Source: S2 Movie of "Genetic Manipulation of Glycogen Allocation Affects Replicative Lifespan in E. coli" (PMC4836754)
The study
The authors follow single E. coli cells over successive divisions and test whether a mutation in csrA, the carbon storage regulator gene (a partial loss-of-function transposon insertion), changes growth and division as cell poles get older. Each rod has one pole made at the last division and one older pole; an "individual" is defined by its older pole and followed through that pole.

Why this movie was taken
It is part of the basic single-cell observation of the mutant. csrA mutant cells grow from a single cell on an LB agar pad at 30°C. Images are greyscale light microscopy with no fluorescent reporter; coloured dots are added annotations. Red marks the pole of Individual A, blue that of Individual B, a progeny of A; an empty dot means before birth, a full dot after. The panel below gives time (hh:mm:ss) and each individual's replicative age (divisions) and chronological age. The printed clock runs from 00:00:00 to 05:58:00 over 180 frames, about 2 min per frame, although the caption says 5 min. Scale not stated.

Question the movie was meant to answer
How do growth and division of the marked individuals proceed as their poles age?

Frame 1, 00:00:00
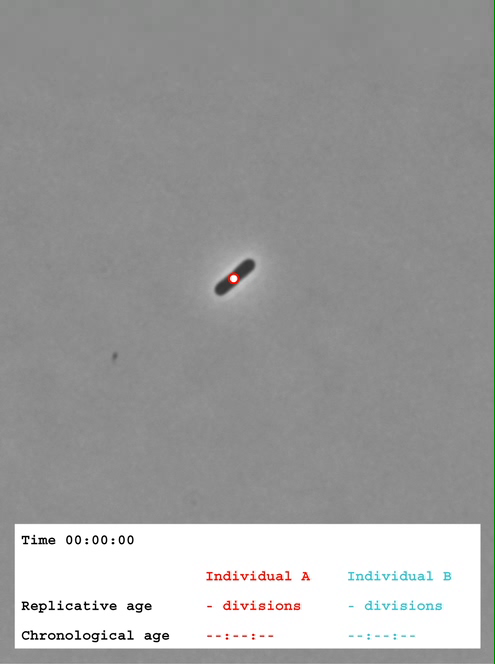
A single csrA mutant *E. coli* cell sits on fresh LB agar as the founder of the lineage, and neither tracked individual has been born yet. In E. coli generally, the rod lengthens by inserting peptidoglycan along its side wall, while the polar caps stay largely inert. An FtsZ ring at midcell then directs septum synthesis, and each daughter inherits one old pole and one newly made pole. The division looks symmetrical, but pole material persists, so a pole can be aged by counting the divisions since it formed.

CsrA is an RNA-binding protein that, in other work, restrains glycogen synthesis and favours glycolysis; cells with reduced CsrA activity store excess glycogen. The experiment asks whether this altered carbon allocation changes growth and division as a pole ages, perhaps because stored material is shared unevenly between daughters.

The founder is a smooth, straight rod, evenly dense to phase-type optics, with no sign of lysis or filamentation. Individual A's empty dot lies at midcell, where the next septum should build the pole that defines A, and both age counters are blank. The dot hides any early constriction, so how near the cell is to dividing is unclear. A single frame also cannot show whether it is already growing.

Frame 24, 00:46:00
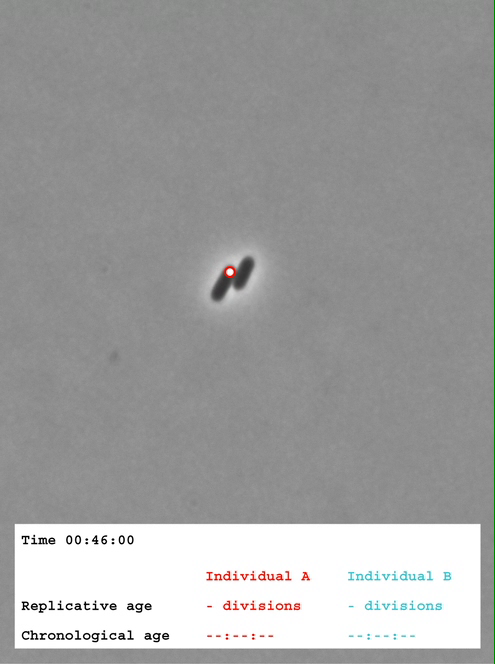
The founder has completed its first division, and septum synthesis at midcell has given each daughter one new pole. It first lengthened by roughly a quarter, so it was already growing at the start. A waist was clear by 00:24, and a gap separated the two halves by 00:30. FtsZ-guided wall synthesis presumably built the two caps while amidases split the shared peptidoglycan.

Between 00:30 and 00:38 the sisters pivoted from end to end to nearly side by side. Probably residual contact at the split septum, pushing by growth and adhesion to the agar turned them, as often happens in young E. coli microcolonies. Growth continued through the turn: together the sisters have gained roughly a tenth in size since splitting, a slow pace much like the founder's.

A's dot rides on one daughter's new pole, yet stays empty with its age counters blank. This division made A's pole, but A is apparently born only at the next division, when that pole becomes its cell's older one. The sisters look similar in size, but the dot hides part of one.

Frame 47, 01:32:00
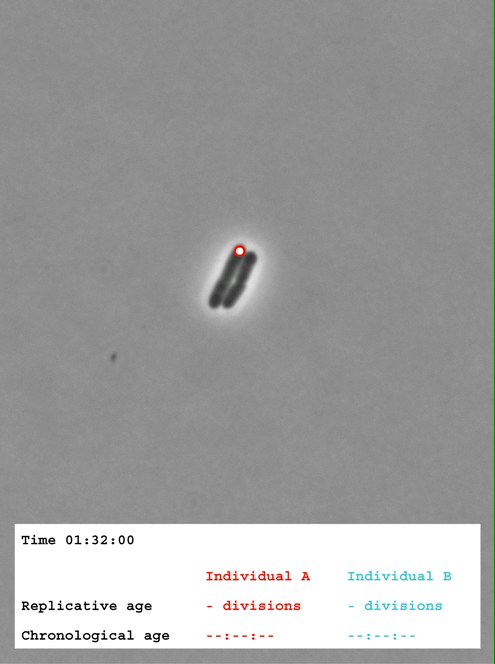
Both daughters have grown to about 1.6–1.7 times their length in 46 minutes, at unchanged width, and both are now starting to constrict. Their absolute growth rate rises slightly, as expected if wall synthesis scales with cell size; csrA loss has not visibly stalled growth at this young age.

The outer old poles barely move, while each new pole slides along the sister's flank until the rods lie alongside each other. This does not mean the new pole grows at its tip: the side wall is probably elongating while the old ends stay in place, perhaps by adhesion to the agar. Side-by-side packing keeps the young microcolony compact.

By 01:32 shallow waists and a slight kink appear near midcell in both rods, hinted at by 01:24, presumably where the FtsZ ring is driving septum synthesis. Neither cell has clearly separated, and A's dot remains empty with blank counters. That fits the idea that A is born at this coming division, more than an hour after the previous one.

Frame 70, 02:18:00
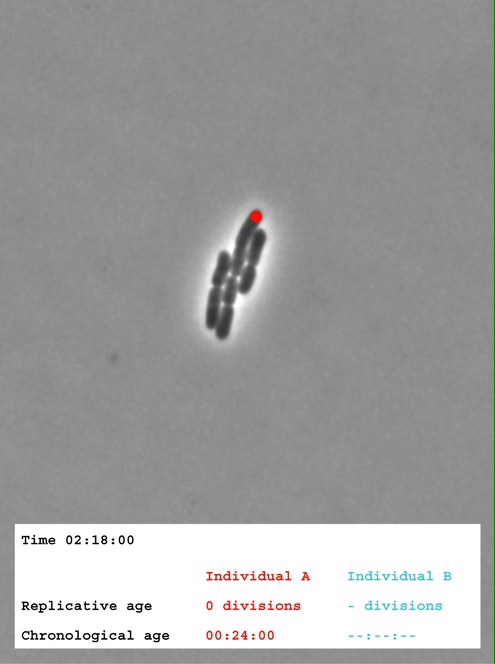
Individual A is born at 01:54, by its counter, when its parent rod completes septation. The pole built at the founder's division becomes A's older pole, as the empty dot implied. The neighbouring rod shows a clear gap by about 01:40, so the two sisters divide some 14 minutes apart. A's birth comes about 84 minutes after the founder split.

Growth is now faster: summed cell length has roughly doubled in 46 minutes. The next round follows quickly, with constrictions in several cells by 02:10. By 02:18 the other three cells look divided or nearly so, while A shows only a waist and remains at zero divisions. The cells are probably leaving lag on fresh LB, perhaps with overlapping chromosome replication already under way.

Between 02:02 and 02:10, the new poles slip past one another and the four-cell array shears, presumably because elongating end-to-end cells buckle under compression.

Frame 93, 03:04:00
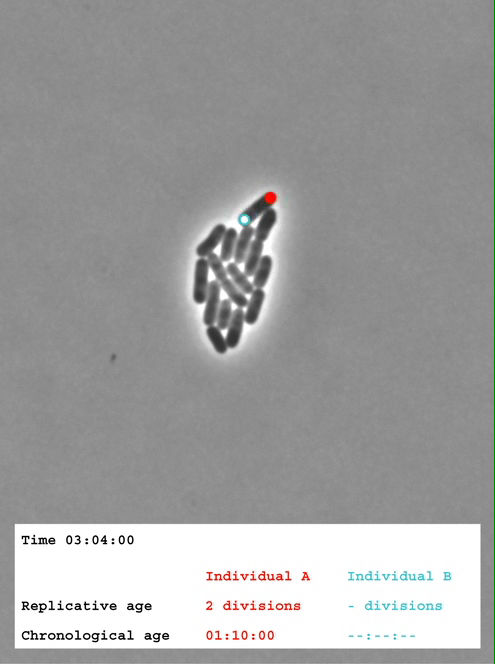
Individual A completes two divisions, adding two rounds to its replicative age without visible slowing. By its counter the first falls at 02:24, 30 minutes after birth, and the second at 02:56, 32 minutes later. The colony divides at a similar pace, from eight cells at 02:26 to about sixteen now. This supports fast growth after the slow first cycles, and csrA loss is not limiting A at this age.

A's second septum has built the pole now carrying B's empty dot. Following A's precedent, B should be born when A next divides and the daughter takes that pole as its older one.

As inner cells elongate against their neighbours they buckle and lie obliquely, widening the colony, while A swings outward with its old pole still at the edge. The founder's own two end poles can still be followed: one tips the rod lying beside A, the other tips a dense rod at the opposite end, which divides at about 02:50. Both tips look darker than the rest of their rods. Stored glycogen held at old poles is possible, but phase contrast also lightens crowded cells, so density alone is not evidence of it.

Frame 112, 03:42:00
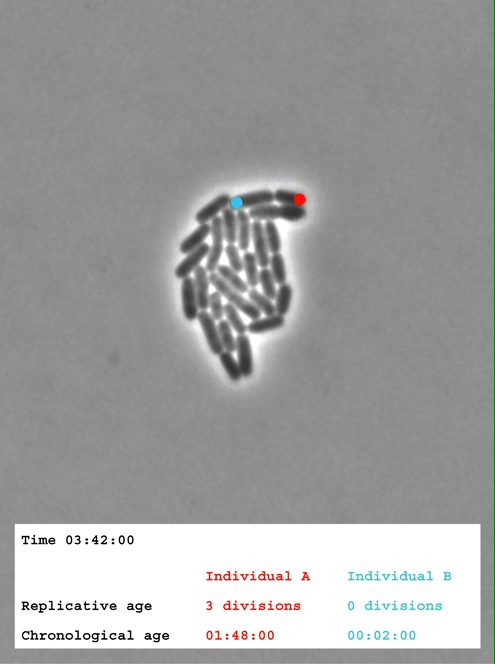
Individual A completes its third division at 03:40, and the same septation gives birth to B. As predicted, B's defining pole, built at A's previous division, is now the older pole of the inner daughter. A's waist was clear by 03:36.

A took 44 minutes for this cycle, against 32 for the previous one, and elongated only about 1.5-fold over the 38 minutes shown. The colony nearly doubled to about 30 cells in that time, so A now lags its relatives. Ageing of the pole could explain this, but one long cycle could equally be chance variation.

A's daughter is about a third shorter than B's, and the waist was already off-centre when it first showed, so the septum itself was placed toward A's old pole. In other E. coli, glycogen gathering at the old pole near stationary phase pushes the nucleoid and division site aside (PMC12706056); whether that happens here cannot be seen. Slow growth is not unique to A. One dense rod at the opposite colony end, carrying one of the founder's original poles, barely elongates and does not divide. Perhaps old-pole cells retain stored or damaged material, but density alone cannot identify it.

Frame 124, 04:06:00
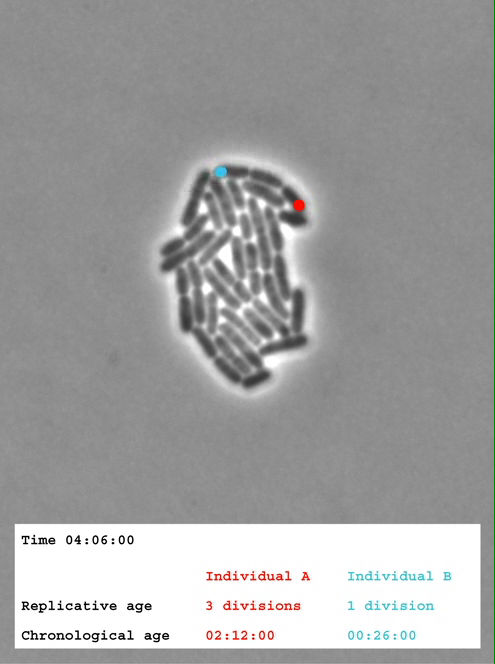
Individual A has almost stopped growing, while its daughter lineage B completes a full cycle. B lengthens roughly 1.5-fold, shows a waist by 04:02, and is counted as divided at 04:04, within 24 minutes of birth. Over the same period A gains little length and shows no clear constriction. B's larger size at birth could shorten its cycle, but it does not explain A's near-arrest. A lies on the open colony edge close to B, so local nutrient shortage is also unlikely. This makes a lasting slowdown more plausible than the chance long cycle I considered earlier.

A's neighbour shows the same contrast: by about 03:50 it splits into a dense, short outer cell that barely elongates and a paler inner cell that grows. The outer cell keeps one of the founder's original poles. The dense cell at the far end, which keeps the other, also remains short, merely swinging sideways as neighbours push. All three slow cells thus carry poles at least as old as A's. They may be retaining glycogen or damaged material at the expense of growth, but the contents are unidentified.

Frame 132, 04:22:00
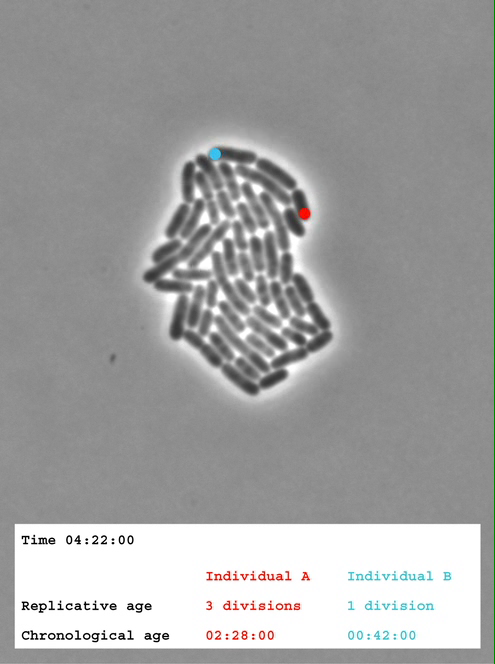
Individual A remains nearly arrested: 42 minutes after its third division it has gained little visible length and shows no clear waist, although the dot hides one end. B and its newest sister keep growing, each lengthening about 1.3–1.4-fold in 16 minutes. Because these relatives share A's exposed edge and grow well, a cell-intrinsic limit in A remains more likely than starvation. A's dense neighbour and the short dense cell at the far end also barely elongate.

Density alone does not mark arrest, which tempers my earlier suggestion. Two dark rods on A's side of the colony, farther from B, split into daughters by 04:20–04:22, and a long edge rod near B divides by about 04:14. Whatever stops A is therefore not simply edge position or darkness.

Growth also relieves packing stress. On the opposite flank, two cells swing outward between 04:08 and 04:16 while the interior gap closes, probably buckling under pressure from elongating neighbours.

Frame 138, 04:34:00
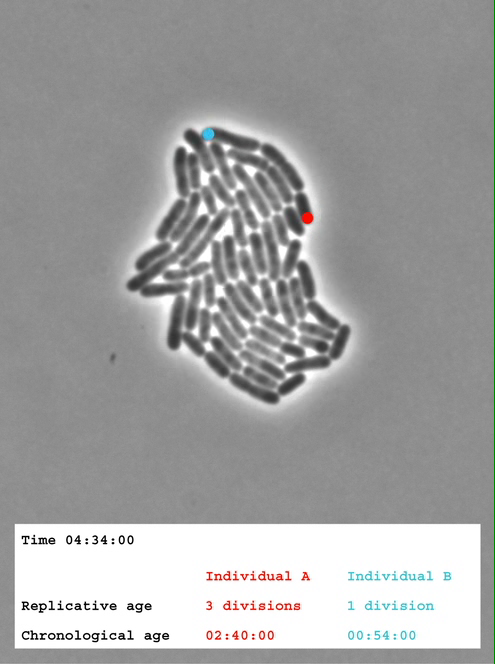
Individual A stays nearly arrested, now 54 minutes after its third division. This is longer than any of its earlier cycles as an individual, yet it gains almost no visible length and shows no clear waist, though the dot covers one end. Its dense neighbour and the short dense cell at the far end also barely elongate, while the colony around them spreads and several rods divide. A keeps its smooth outline and density, so it has not visibly lysed; whether its metabolism is impaired cannot be seen.

B lengthens by about a quarter and its sister slightly more. B remains at one division 30 minutes after the last, already past its first 24-minute cycle. That small delay is within ordinary variation and is not evidence of ageing.

Growth also moves cells about. The dark rod at the colony's lower corner lengthens by about a third while it pivots outward, so a dark edge cell can still grow well. In the notch beyond A, a paler cell tips out of line early, probably buckling under pressure from elongating neighbours.

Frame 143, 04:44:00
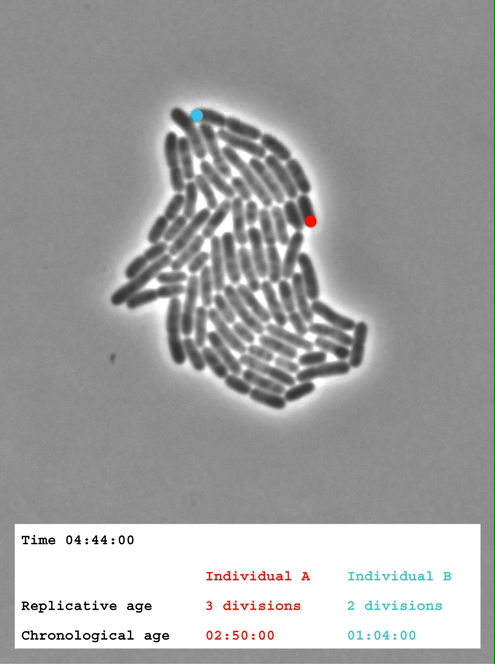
Individual B completes its second division at 04:44, while Individual A remains essentially arrested 64 minutes after its third. B's rod shows a waist by 04:40 and is now two adjoining cells. Its second cycle took 40 minutes against 24 for the first, so the delay I called small has grown. B's sister, which took the new pole at B's first division, is itself split by 04:38, about 6 minutes ahead of B. Because both sisters had cycles over half an hour, the longer cycle is not specific to B's older pole. B's short first cycle may partly reflect its larger size at birth.

A gains no measurable length beside these dividing relatives, again arguing for a cell-intrinsic block. Its dense neighbour also hardly grows. Across the colony, other edge rods, including several on the opposite flank, elongate and divide, so neither the medium nor reduced CsrA activity is halting growth generally. What stops A, whether retained glycogen, damage or something else, cannot be seen here.

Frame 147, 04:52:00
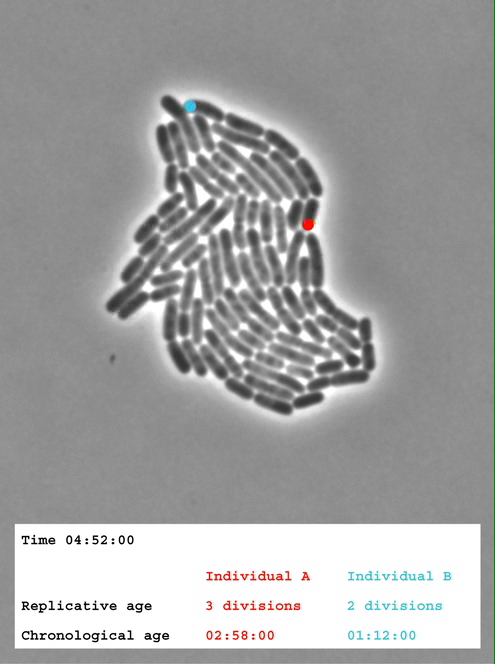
Individual A stays almost arrested, 72 minutes after its third division and well beyond its longest completed cycle. It shows no clear elongation or waist, although the dot hides one end, and its dense neighbour is equally short. A does move. Its marked pole swings inward as the edge rod beyond the notch slides up to it, so A is probably being rotated by growing neighbours rather than by its own growth.

B is 8 minutes into its third cycle and has lengthened by roughly 10–20%, so its second division has not visibly slowed it.

Other edge cells complete septation. The upright rod at the far lower corner has become two distinct cells by about 04:50, and a long rod on the opposite flank also separates into two. Both dividing rods are dark, again showing that darkness does not predict arrest. A's outline stays intact, so lysis is not the cause.

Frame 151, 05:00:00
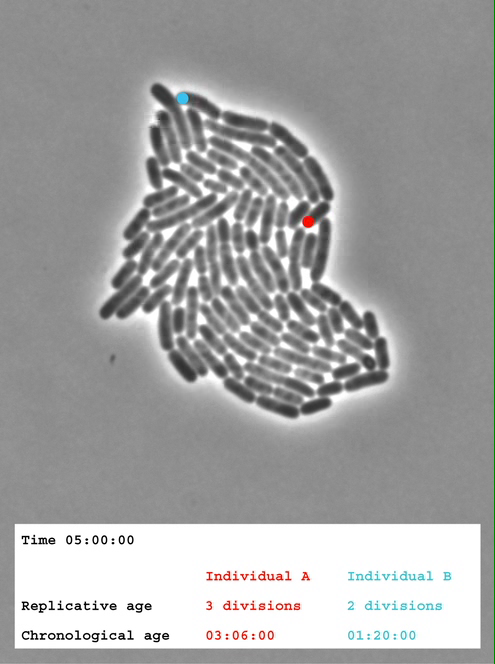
Individual A remains nearly arrested 80 minutes after its third division, and its neighbours' growth is now burying its old pole. A keeps its short length with no visible waist, although the dot hides one end. It turns from nearly parallel with the colony edge to oblique as the longer edge rod pushes past its marked pole. A's dense neighbour, equally short, tilts with it. A's arrest began while that pole faced open agar, so confinement cannot have started it.

B, 16 minutes into its third cycle, lengthens by roughly 15% and shows no clear waist, so two divisions have not visibly slowed it.

Growth pressure is released in sudden slips. On the opposite flank an inner rod swings into a gap between 04:56 and 04:58, and by 05:00 the edge rod beside A breaks end-to-end alignment with the cell behind it. Near the far lower corner, a short dark cell becomes a ring with a pale centre. It is probably being tipped on end by its neighbours, so its shape should not be read as lysis.

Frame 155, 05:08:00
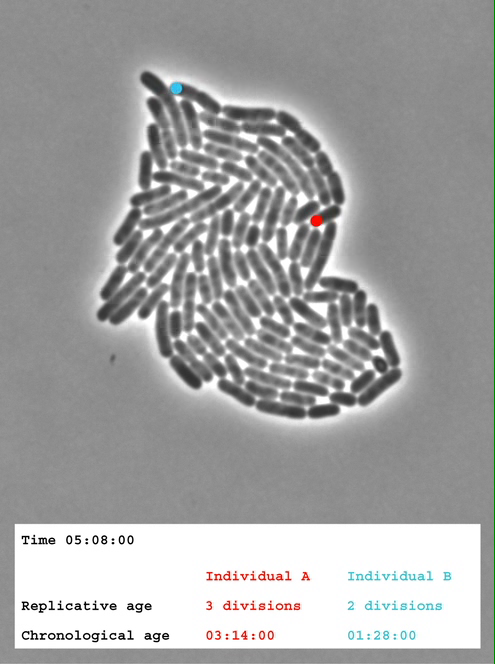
Individual A remains nearly arrested 88 minutes after its third division, while the cells beside it keep cycling. It gains no measurable length and shows no clear waist outside the dot. It rotates further across the colony edge, marked pole inward and the other end still facing open agar, so it probably still has nutrient access. Just beyond that end, a long edge rod pinches at midcell and looks like two cells by 05:08, again pointing to a limit within A.

B, 24 minutes into its third cycle, gains roughly 20% in length, and a shallow waist appears near midcell by 05:08. FtsZ-driven septation is probably under way, so two divisions have not blocked B.

Across the notch from A, edge cells swing apart and fan outward from 05:02, opening gaps, probably because growth behind them buckles their file. Near the far corner, the ring-shaped cell stays dark and sharply outlined, supporting tipping on end rather than lysis.

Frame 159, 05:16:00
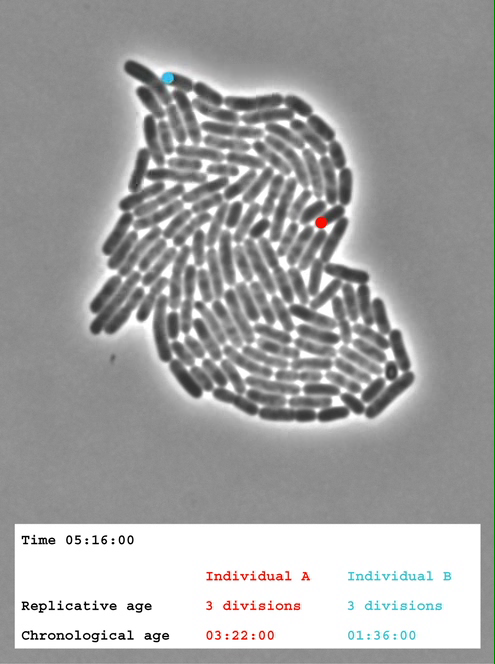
Individual B completes its third division at 05:16, reaching A's replicative age without A's arrest. The waist seen at 05:08 deepens until B's rod is nearly two separate cells by 05:12, as expected when septum closure and cap separation finish. B's cycles now run 24, 40 and 32 minutes, so the longer second cycle was not the start of progressive slowing. B's three divisions took 96 minutes against A's 106, so they are broadly comparable up to this age.

A has spent those same 96 minutes without dividing, still short with no visible waist outside the dot. The long edge rod touching it splits in two by 05:16, again favouring a limit inside A. Three divisions are therefore not enough to cause arrest; B's next cycle is the fairer comparison.

A short, dense inner cell turns among growing neighbours with little visible lengthening, perhaps another slow grower or a tilted cell; its pole age is unknown.

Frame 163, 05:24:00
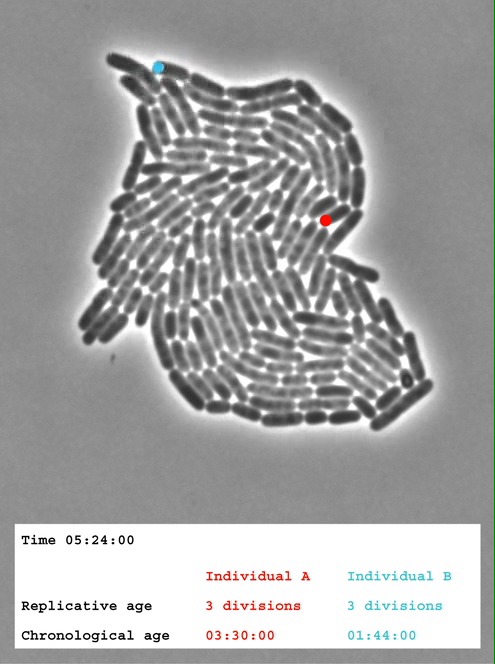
Individual A remains nearly arrested 104 minutes after its third division, almost as long as its first three divisions took together. It keeps its short length, with no waist outside the dot, and its dense neighbour is equally static. The long rod beside A lengthens by about 10–15% and pivots across A's outer end, nearly closing it off from open agar. My earlier point that A still faces the agar therefore no longer holds, but its arrest began long before this enclosure.

B, 8 minutes into its fourth cycle, lengthens by roughly 15% with no clear waist, so it has passed the age at which A stalled without yet slowing visibly.

Two short dense cells inside the colony turn as neighbours push but hardly elongate, making slow growth more plausible than transient tilting for the one noted earlier; their pole ages are unknown. On the opposite flank, an edge rod completes septation by 05:20, and the long dark rod at the far corner keeps elongating.

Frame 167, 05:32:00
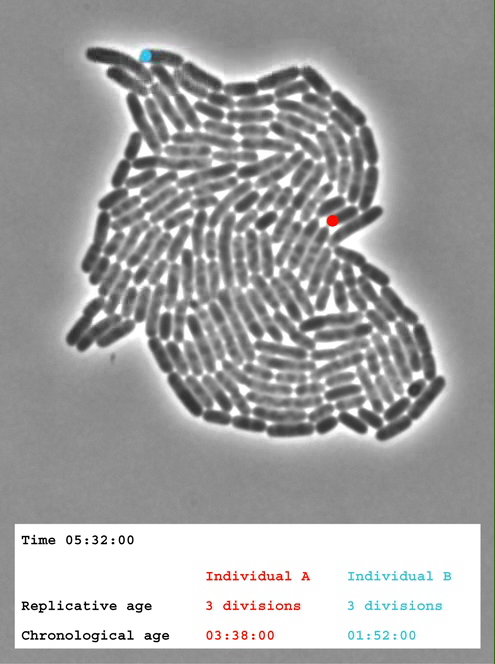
Individual A stays nearly arrested 112 minutes after its third division, now longer than its first three divisions took together (106 minutes). It gains no measurable length and shows no waist outside the dot, and its dense neighbour is just as static. The long rod against A lengthens by roughly 15% and swings its free end out over the agar, so cells sharing A's surroundings still build wall. B, 16 minutes into its fourth cycle, has also lengthened by about 15%, with no clear waist yet.

The ring-shaped cell near the far corner turns oblique from 05:28 and its pale centre shrinks, though it stays a short oval with a sharp dark outline. This fits a cell tipped on end and rocked by its neighbours better than lysis.

The edge rod across the notch from A pinches by 05:28 and looks like two cells by 05:32, as do the long corner rod and two rods on the opposite flank. The two short dense inner cells still hardly elongate, so slow growth remains confined to a few cells of unknown pole age besides A and the two that keep the founder's original poles.

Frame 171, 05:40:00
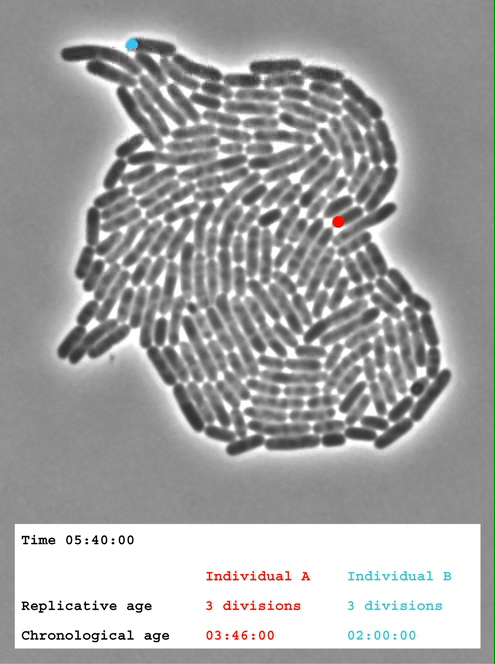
Individual A stays arrested 120 minutes after its third division. It gains no measurable length and shows no waist outside the dot, and its dense neighbour is equally static. The long rod pressed against A lengthens by roughly 20–25% in these 8 minutes, so nutrients still reach this spot and the limit again looks intrinsic to A. The two short dense inner cells also barely elongate. B, 24 minutes into its fourth cycle, lengthens by about 15% without a clear waist, so it is still growing past the age at which A stalled.

Growth elsewhere reshapes the edge. Across the notch, the nearest edge cell pivots progressively until it lies alongside A's long neighbour, narrowing A's access to open agar; crowding behind it probably drives this. On B's side of the colony, a bowed edge file gives way faster: one rod slips outward past its neighbours between 05:36 and 05:38, as expected from sudden release of compression.

The formerly ring-shaped cell rounds up again in outline and stays dark, so it has probably tipped back on end.

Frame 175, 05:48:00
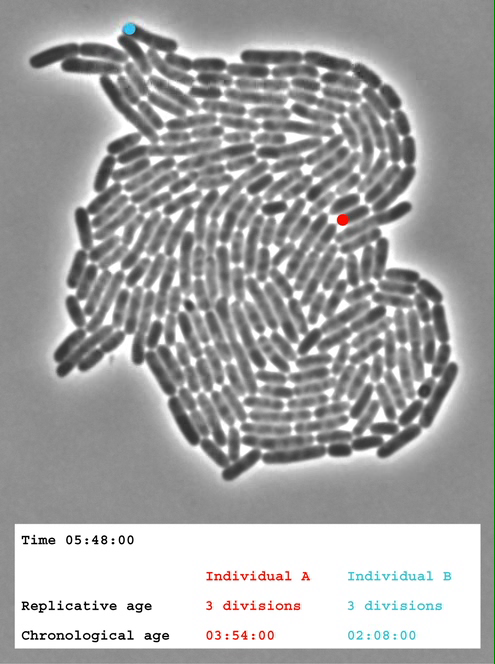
Individual A remains arrested 128 minutes after its third division. Its visible length is unchanged, no waist shows outside the dot, and its smooth outline still gives no sign of lysis. Its dense neighbour and the short dense inner cells are equally static. The long rod touching A lengthens by a further 10–15% and by 05:48 looks pinched near its middle, probably at a forming septum, so the full growth-and-division cycle still runs right beside A.

B is 32 minutes into its fourth cycle, within its earlier range of 24–40 minutes. It lengthens by roughly 15%, and a faint paling with a very shallow waist appears near midcell by 05:46–05:48, so septation may just be starting. B's marked pole swings outward, away from the long bowed rod beside it, which now looks like two cells.

Across the notch from A, the edge file breaks from 05:42 onward: one rod turns upright while the next pivots flat. Growing cells behind probably buckle it. The round dark corner cell has not lain down, so it is probably still tipped on end.

